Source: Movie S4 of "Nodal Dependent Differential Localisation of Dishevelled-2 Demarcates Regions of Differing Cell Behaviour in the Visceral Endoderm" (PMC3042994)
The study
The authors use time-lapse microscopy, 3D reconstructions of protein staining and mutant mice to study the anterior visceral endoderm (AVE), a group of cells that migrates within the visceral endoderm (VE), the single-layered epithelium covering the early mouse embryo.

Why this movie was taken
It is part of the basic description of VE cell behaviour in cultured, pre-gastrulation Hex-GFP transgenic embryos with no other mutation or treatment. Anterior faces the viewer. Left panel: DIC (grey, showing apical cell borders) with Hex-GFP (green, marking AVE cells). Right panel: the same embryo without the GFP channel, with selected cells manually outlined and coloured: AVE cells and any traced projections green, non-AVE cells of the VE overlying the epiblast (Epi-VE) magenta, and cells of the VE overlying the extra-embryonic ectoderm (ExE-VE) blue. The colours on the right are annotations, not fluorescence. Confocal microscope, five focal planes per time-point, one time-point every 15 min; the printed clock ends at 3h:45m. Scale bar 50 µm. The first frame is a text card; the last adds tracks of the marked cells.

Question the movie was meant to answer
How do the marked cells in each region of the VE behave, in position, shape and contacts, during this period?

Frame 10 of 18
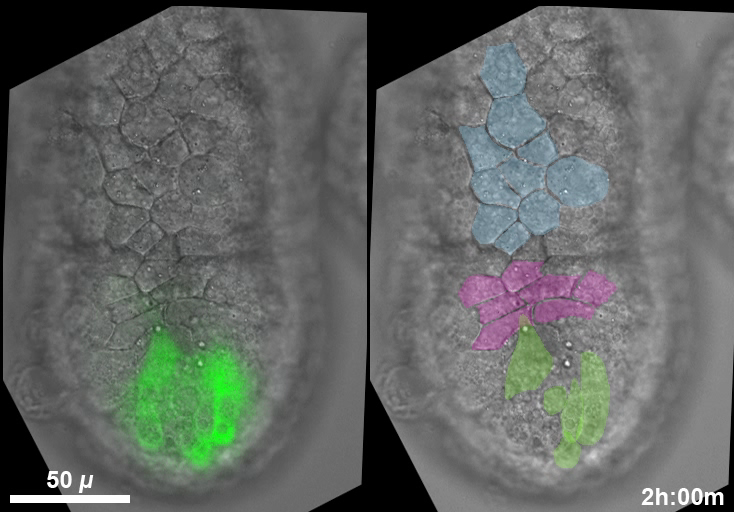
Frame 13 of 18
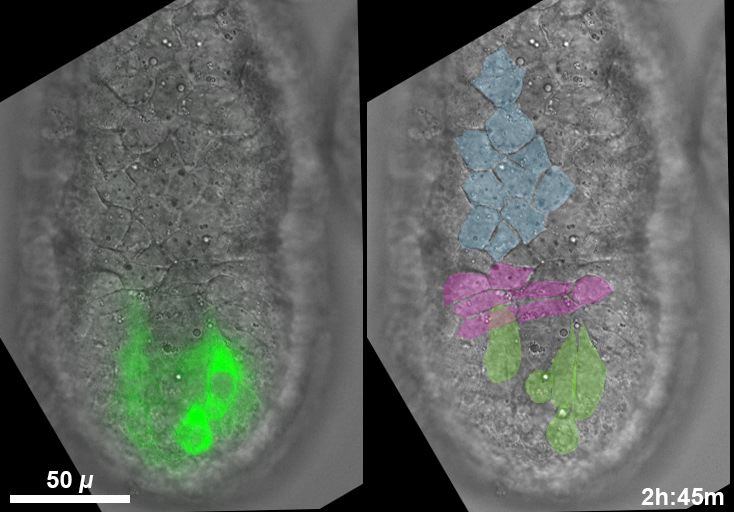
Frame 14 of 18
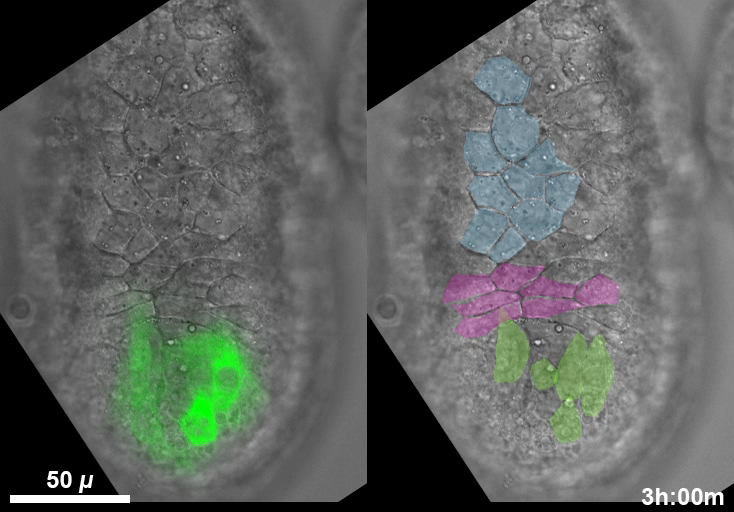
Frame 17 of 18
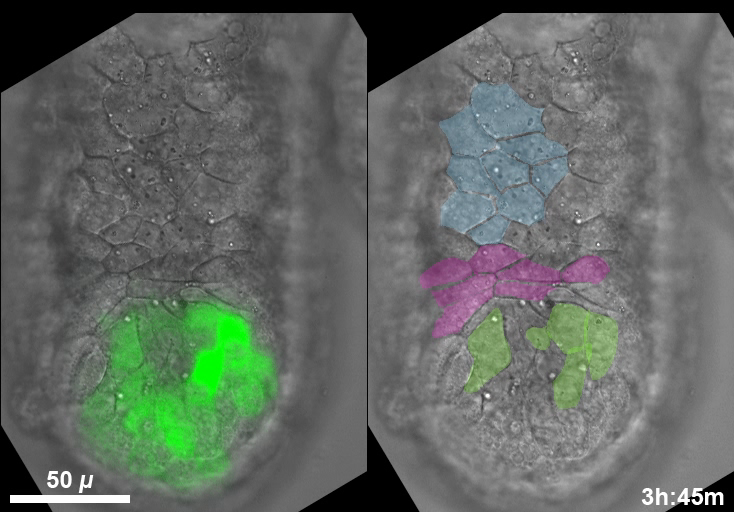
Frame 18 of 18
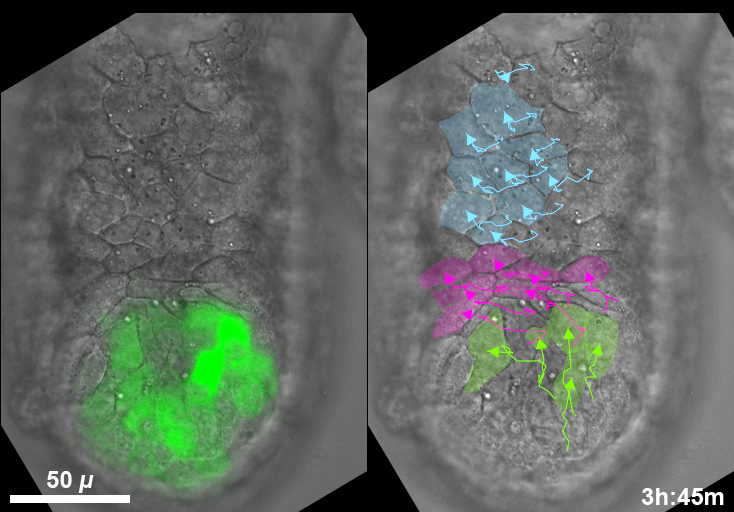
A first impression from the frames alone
Neighbour exchange inside the Epi-VE, passing through a long-lived near four-way junction. Seen: a short shared border between two central Epi-VE cells shrinks from frame 10, is almost a point in frames 12–14, and in frame 17 the other two cells share a short new border. Established: epithelia can rearrange without opening by shrinking one junction, passing through a four-way vertex and growing a new junction. Inference: the near-point stage seems to last at least 30 min (2h:30m–3h:00m), and the new contact appears only after the leader's overlap goes. The AVE may bring the junction to the four-way state, with resolution needing relief of compression or withdrawal of the underlying process. The new border is clear at only one time-point.

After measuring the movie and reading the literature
Four embryo surface cells slowly swap neighbours
In one mouse embryo, two surface cells ahead of the migrating head-organiser cells appear to lose a very short shared border, the four cells around it meet almost at a point in samples spanning 45 minutes, and the other two then seem to touch; this is the kind of neighbour swapping the authors already report, and no cause was tested.

First, what could not be shown. The new contact concerns one quartet in one embryo, seen at two time-points. Depth cannot be tested, because planes are 10.78 µm apart and only a composite is supplied. An automated search for the border that defines the contact was inconclusive.

Ahead of the leading AVE cell, four Epi-VE cells meet at a short junction: middle-left, upper-right, lower-left and lower-right. On the authors' outlines the lower-left/upper-right border measures 3.0 and 2.7 µm at 2h00 and 2h15 and zero at 2h30. The cells stay within about 1.6 µm of one point in the four samples from 2h30 to 3h15, one of them obscured by debris. Middle-left and lower-right then appear to touch. At 3h30 the painted border disagrees, but a strong DIC edge lies 3 pixels left of a reference vertex, as at 3h45, whereas at 3h00–3h15 it lay 4–6 pixels right. Read by hand, the contact is about 4 µm at 3h30 and 3 µm at 3h45; Figure 2C', a second painting of the last image, agrees.

So the exchange is probable, with changes to the first description. The border was never long: it ranged from zero to 5.2 µm from the start and was near four-way at 0h15 and 0h45 as well. Sampling every 15 min cannot separate a stalled vertex from flicker.

The proposed role of the AVE process is untested and the timing does not favour it. Painted overlap was largest early, while the border ranged from zero to its maximum; it was absent at 2h15 with the border present, and returned at 2h45. The only point in favour is that overlap is gone when the new contact is clearest.

Of two other movies, one (S3) has a comparable quartet, near a common point in 6 frames and exchanging neighbours; S5 does not. One outlined ExE-VE group in S3 stays at 7.3–12.4 µm, but painted ExE-VE cells in the present movie also come within 2.3–2.7 µm. A near-four-way junction is therefore not special to Epi-VE on this evidence.

The paper already reports and counts Epi-VE exchange ahead of the AVE. The nearest other paper, PMC3274502, describes T1s, edges contracting to a point, and rosettes not seen to resolve; stalled and reversible T1s are known elsewhere. What remains is the junction-level course of one quartet: a small new case of a known kind. Membrane-labelled imaging at 1–3 min would settle contact and dwell.

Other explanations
1. Focus, tilt or outlining artefact, with no real exchange: about 0.23. For: planes 10.78 µm apart; contacts of 4–10 px; frame 16 outline conflict; a check inconclusive. Against: edge position matches in frames 16 and 17 (both panels, but these show the same image). Fig. 2C' is a second painting of the same image, not independent data.
2. The leader's basal process drives the vertex to four-way and its withdrawal releases it: about 0.06. For: painted overlap is 0 in frames 16–17. Against: overlap is largest in frames 3–8 (52–99 µm²) while LL–UR ranges 0–5.2 µm; it is 0 in frame 11 with LL–UR still 2.7 µm, then 60 µm² in frame 13; ML–LR 1.6 µm is drawn in frame 14 with overlap present. In S3 the visible GFP lies roughly 20 µm or more distal by eye, though dim processes were not traced. With 1 event, timing cannot test cause.
3. An early rosette: low; the TOP/ML/UR vertex is close but no five-cell point was seen.

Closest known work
Nearest: PMC3042994 (opened), the same movie; reports and counts Epi-VE exchange. Left over: the junction-level course of one quartet.
PMC3274502 (opened): same group, Epi-VE rosettes form by intercalation in 15-min DIC movies, 5 seen forming and none resolving; T1s and edges contracting to a point are stated as observed. Differs: five or more cells, no four-cell dwell.
PMC2914637 (opened): AVE neighbour exchange, basal projections, vertices of up to 7 cells.
PMC4216468 (opened): review; offers apical remodelling or basal projections as drivers of exchange, so the causal idea is in print as a hypothesis.
PMC11511681 (opened): light-sheet study of basal projections; no four-way analysis in passages read.
PMC11500814 (opened): fourfold vertices can be stable for long times; rosettes persist 15–40 min in Drosophila; T1s can stall or reverse.
PMC5703647: search abstract only; junction-length fluctuations drive exchange.

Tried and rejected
Watershed on raw DIC failed in most frames (contacts of 10–46 µm). Painted-outline watershed leaked in frames 4, 9, 13, 15 and 17. Four-cell closeness across all painted cells merged cells in many frames (4–7 of 7 Epi-VE found, none in frame 6), so its large values mean nothing; its small ones (2.1–2.9 µm) occur in both regions. S3 outline distances fail where outlines hide each other, and S5 gave no exchange. The automated ML–LL border search did not find a consistent border in frame 17, nor in control frame 14. My earlier statement that this vertex is absent from ExE-VE is withdrawn.

